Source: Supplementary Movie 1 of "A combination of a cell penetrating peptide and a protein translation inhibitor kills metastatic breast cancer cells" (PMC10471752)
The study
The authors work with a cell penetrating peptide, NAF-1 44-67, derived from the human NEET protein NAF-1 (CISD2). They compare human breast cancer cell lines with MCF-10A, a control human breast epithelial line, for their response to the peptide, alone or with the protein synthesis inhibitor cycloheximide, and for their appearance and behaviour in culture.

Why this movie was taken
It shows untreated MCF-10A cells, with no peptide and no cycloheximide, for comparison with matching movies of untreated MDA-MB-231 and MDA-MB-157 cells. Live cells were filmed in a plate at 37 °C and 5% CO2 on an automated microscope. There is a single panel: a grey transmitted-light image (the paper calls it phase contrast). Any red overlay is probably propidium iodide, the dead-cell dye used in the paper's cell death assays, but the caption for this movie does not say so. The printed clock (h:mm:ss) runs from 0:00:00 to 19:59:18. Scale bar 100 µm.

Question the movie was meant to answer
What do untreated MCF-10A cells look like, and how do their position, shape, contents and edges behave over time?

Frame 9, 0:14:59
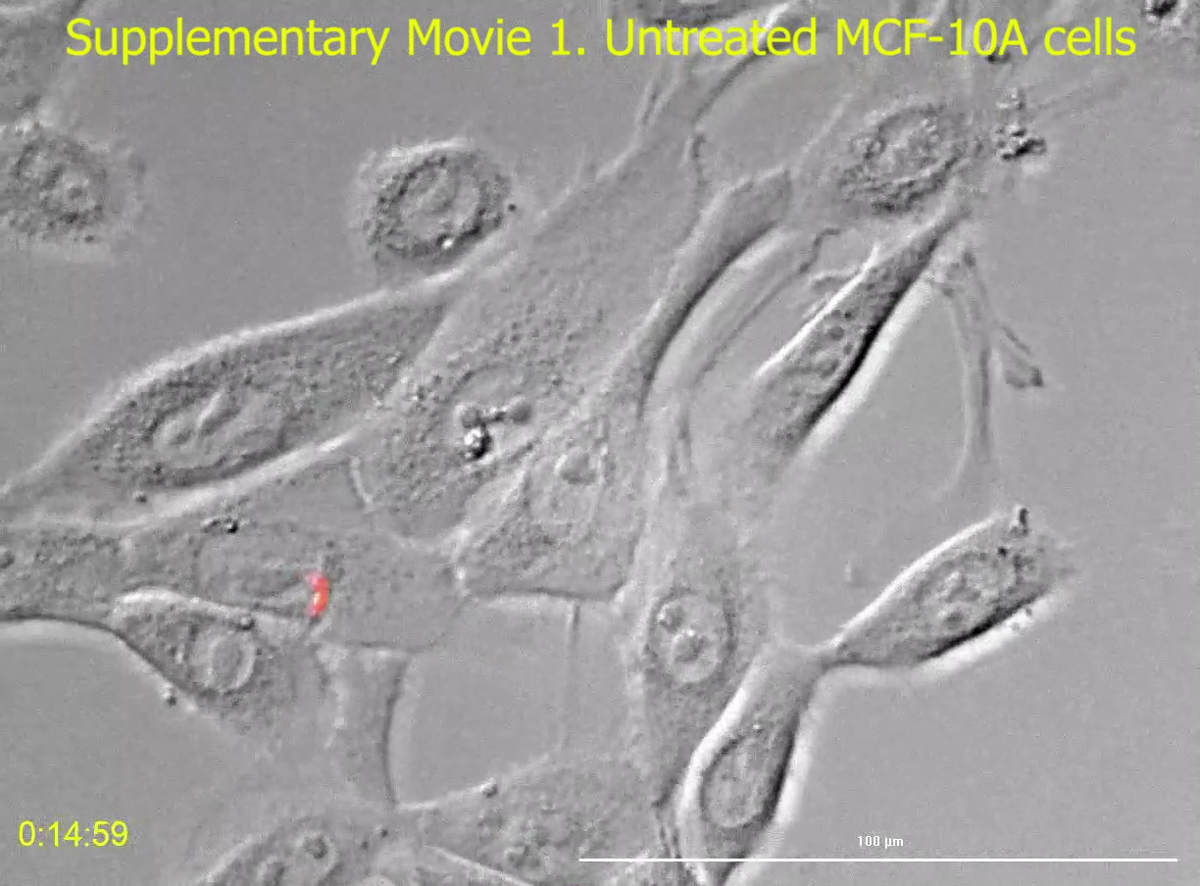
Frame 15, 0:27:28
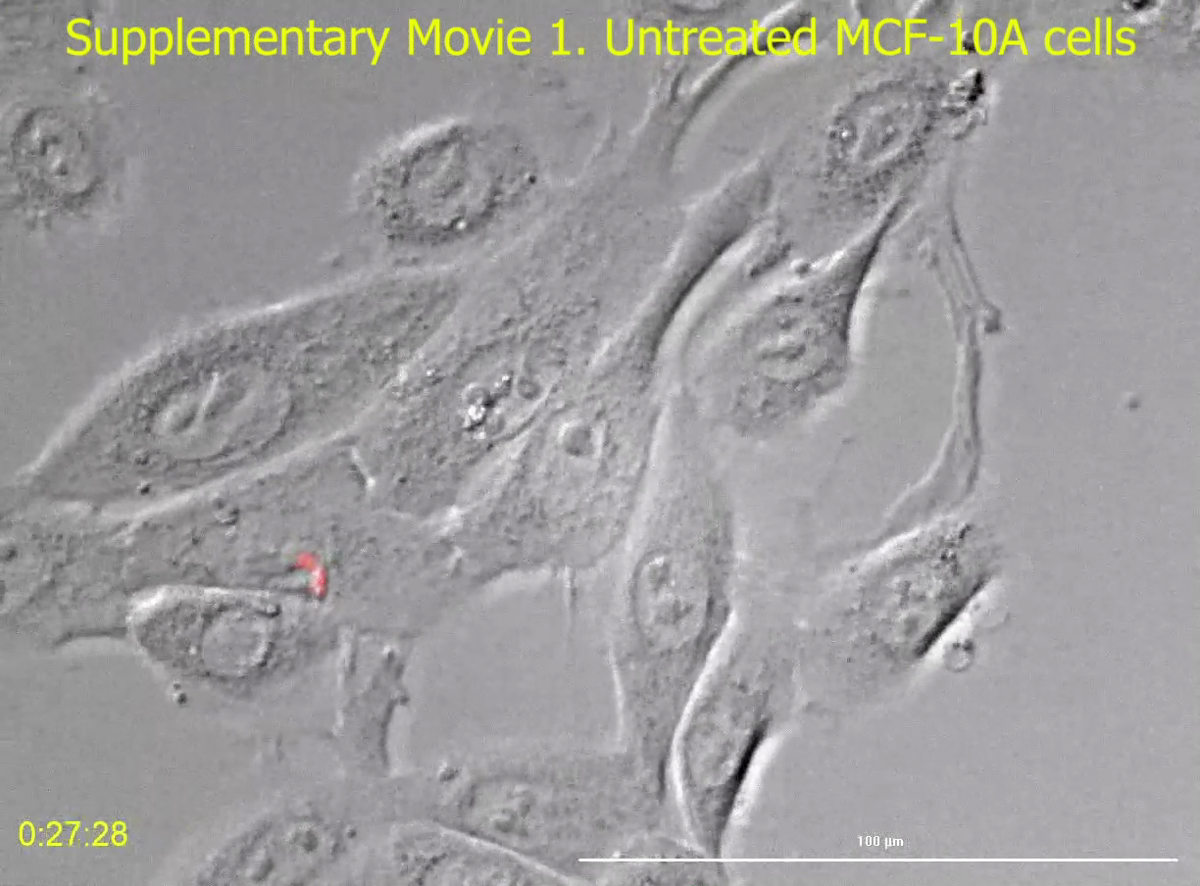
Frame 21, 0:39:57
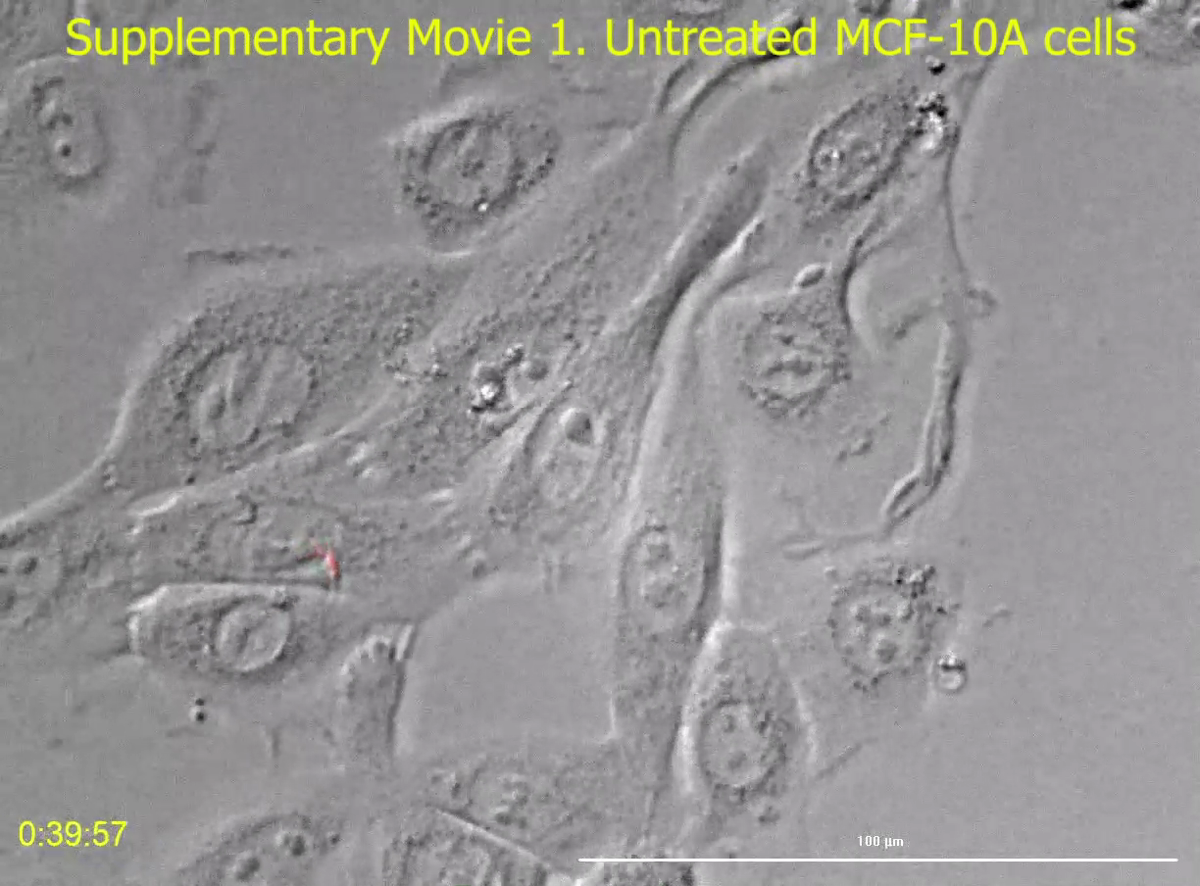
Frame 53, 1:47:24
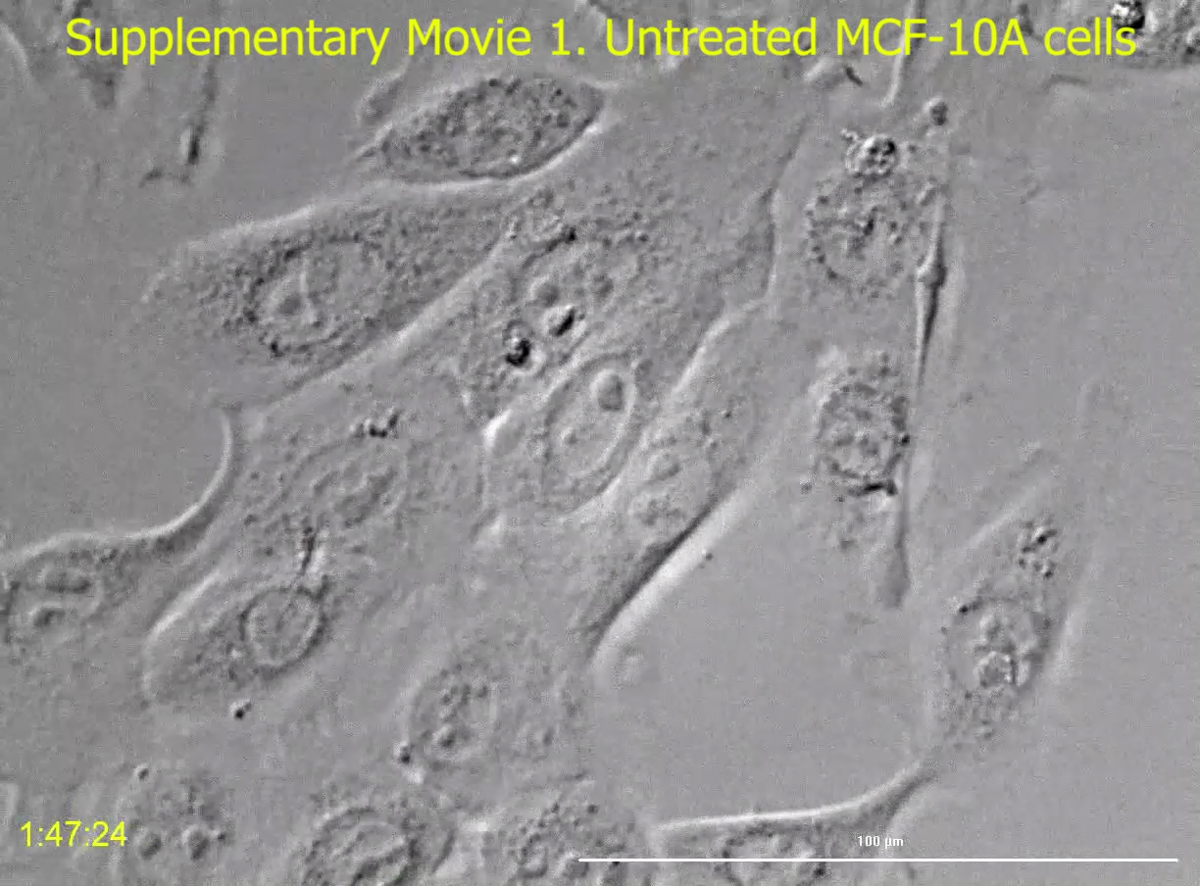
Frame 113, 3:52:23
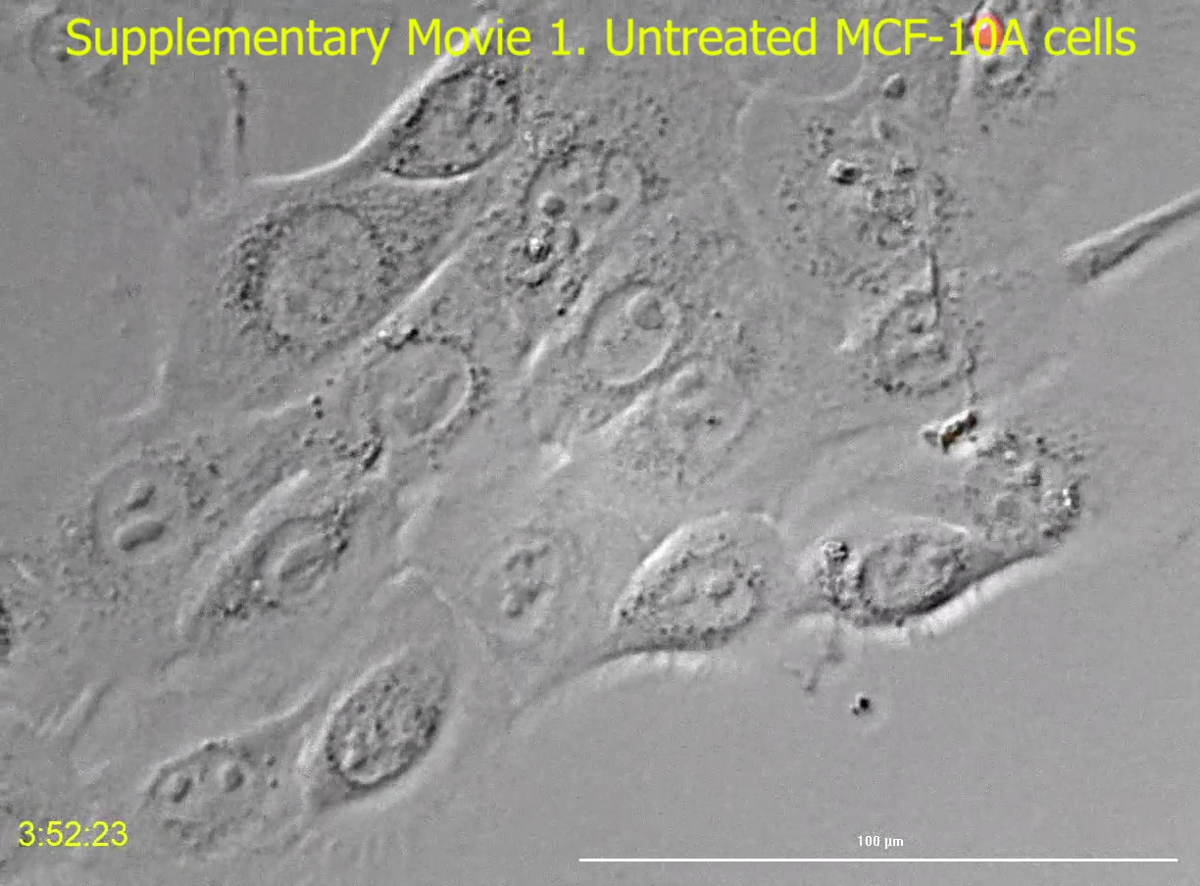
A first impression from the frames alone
The cell that dies had picked up a refractile clump about six hours earlier. Seen: a loose refractile clump lies beside this cell at 0:14:59 and sits on it by 0:27:28. It stays near the nucleus through about 3:52, then gives way to scattered and clustered granules. A small labelled spot appears beside those granules at about 4:40-5:15, and the nucleus fills with label at 6:25-6:42. The notes treat the labelled spot and the death as unlinked and do not trace the clump back. Inference: MCF-10A cells may take up dead-cell debris, and indigestible or membrane-damaging cargo could rupture lysosomes and cause death without blebbing. This is one cell, and another cell keeps a similar clump for about 17 hours and lives, so coincidence is quite possible.

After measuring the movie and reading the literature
Dying breast cell had carried debris clump
One untreated breast cell gathered a clump of debris about six hours before it died, and a piece of that clump lit up briefly about 1 h 40 min before the nucleus did, but eight other carriers followed in these movies did not die while in view, so there is no sign that the clump was the cause.

The observation is real; its causal reading is not supported. The tests that would show cause (a lysosome-damage marker, proof of internalisation, carrier and non-carrier death rates) cannot be run here, and the partial test that can, the fate of other carriers, goes against it: 1 of 9 followed carriers died.

Seen, in one cell: a refractile clump enters from the right at 5-7 min, reaches the perinuclear granules of the upper right cell by about 25-30 min, compacts, and splits near 3:20-3:45 into a compact body and looser granules. The compact body itself then turns red: none at frame 134, 10 pixels at 135, 512 at 142, none above threshold at 154. This is tighter than the first reader's 'labelled spot beside the granules'. At half the threshold, at most 24 pixels remain at frames 154-164 and none at 166-184, while two control boxes stay at zero throughout. Red returns at the nucleus at frame 185 and fills it in about 15 min, in the same cell, without earlier blebbing.

Seen in other cells: three further Movie 1 carriers did not die in view, though two were followed only to about frames 205 and 220, and the third clump, kept to the end, sits for a time at a cell boundary. In Movie 7 red-positive cargo is kept about 11 h by a living cell. In Movie 9 one body loses its red and a separate speck stays red over a living cell to the last frames. Two Movie 8 clumps are carried without death. Red cargo was therefore followed by death in 1 of 5 carriers. A fragment at a cell edge also gained and lost red, so the colour change does not need a ruptured phagosome. The treatments differ, and several corpses have unreadable histories, so this is a count, not a rate.

Inferred: red is propidium iodide, the cargo is dead-cell debris, and it was probably engulfed. Untested: why the cell died.

The paper does not report this. Figs 2A and 6A plot untreated MCF-10A death near zero; Figs 3 and 7 score vesicles and movement. The nearest known result is mammary epithelial engulfment of corpses by cells that stay viable; lysosomal death after milk-fat uptake is also known. What is left is one descriptive record. I give coincidence about 70%, prior stress 20% and cargo-driven death 10%.

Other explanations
(a) Cargo killed the cell by lysosome or membrane damage, ~10%. For: order of events, cargo state change ~100 min before death, no earlier blebbing. Against: 8 of 9 followed carriers did not die in view, including 4 of 5 with red cargo; displayed red returned to background between the two signals. Short follow-up of two Movie 1 carriers weakens this evidence a little.
(b) A cell already failing, or stress from light, PI or changed medium, ~20%. For: granules abundant before death. Against: neighbours look similar and live. Overlaps with coincidence.
(c) Debris stayed on top or outside (a rival about location, 25-30%, compatible with coincidence). For: a fragment at a cell edge gained red at frames 110-116 and lost it by 205, so colour change needs no phagosome. Against: the clump compacts, splits and mixes with perinuclear granules.
(d) Artefact, splice or wrong cell, <3%: smooth rise and fall over ~18 frames with zero in two control boxes.
(e) Small red spot is autofluorescence, not PI, ~10%: the caption does not name the channel.

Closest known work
Nearest: PMC5022528 (opened). Mouse mammary epithelial cells engulf dead neighbours through Rac1; about 20% of wild-type cases in culture, with internalised apoptotic bodies in viable cells. Same: mammary epithelial uptake, engulfer viable, as in 8 of 9 carriers here. Different: no time-lapse of cargo labelling or of an engulfer dying.
PMC6032292 (opened), review: uptake of milk fat globules permeabilises lysosomes and kills mammary epithelial cells under STAT3 (Sargeant 2014, cited there, not opened). Same: cargo then death. Different: milk fat, involution, a lysosomal readout that is absent here.
PMC3485219 (opened): phagosome maturation in smooth muscle cells as non-professional phagocytes; no engulfer death.
Abstracts only: PMC10784359, PMC5712531, PMC11390485.
What is left as new: a single descriptive record of debris cargo gaining and losing red before its carrier died. No new mechanism.

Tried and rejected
First red scan was swamped by the yellow title; redone with text masked. First red spot as the start of nuclear labelling: rejected, it is on the refractile body and fades to background. Red cargo as a predictor of death: failed in S7 and S9. Low residual red joining the two signals: not found at frames 166-184; a faint residue of up to 24 px is present at 154-164. Deaths whose history could not be read, which could favour either side: S7 ~frame 540 enters already rounded; S9 ~frames 63-101 lies under the title with a separate red speck beside it; other S7, S8 and S9 corpses at the frame edges; a corpse at the top right of Movie 1. Non-carrier deaths were not counted, so no relative risk can be given. The earlier statement that the Movie 1 curved clump belongs to one cell throughout is narrowed after a check.

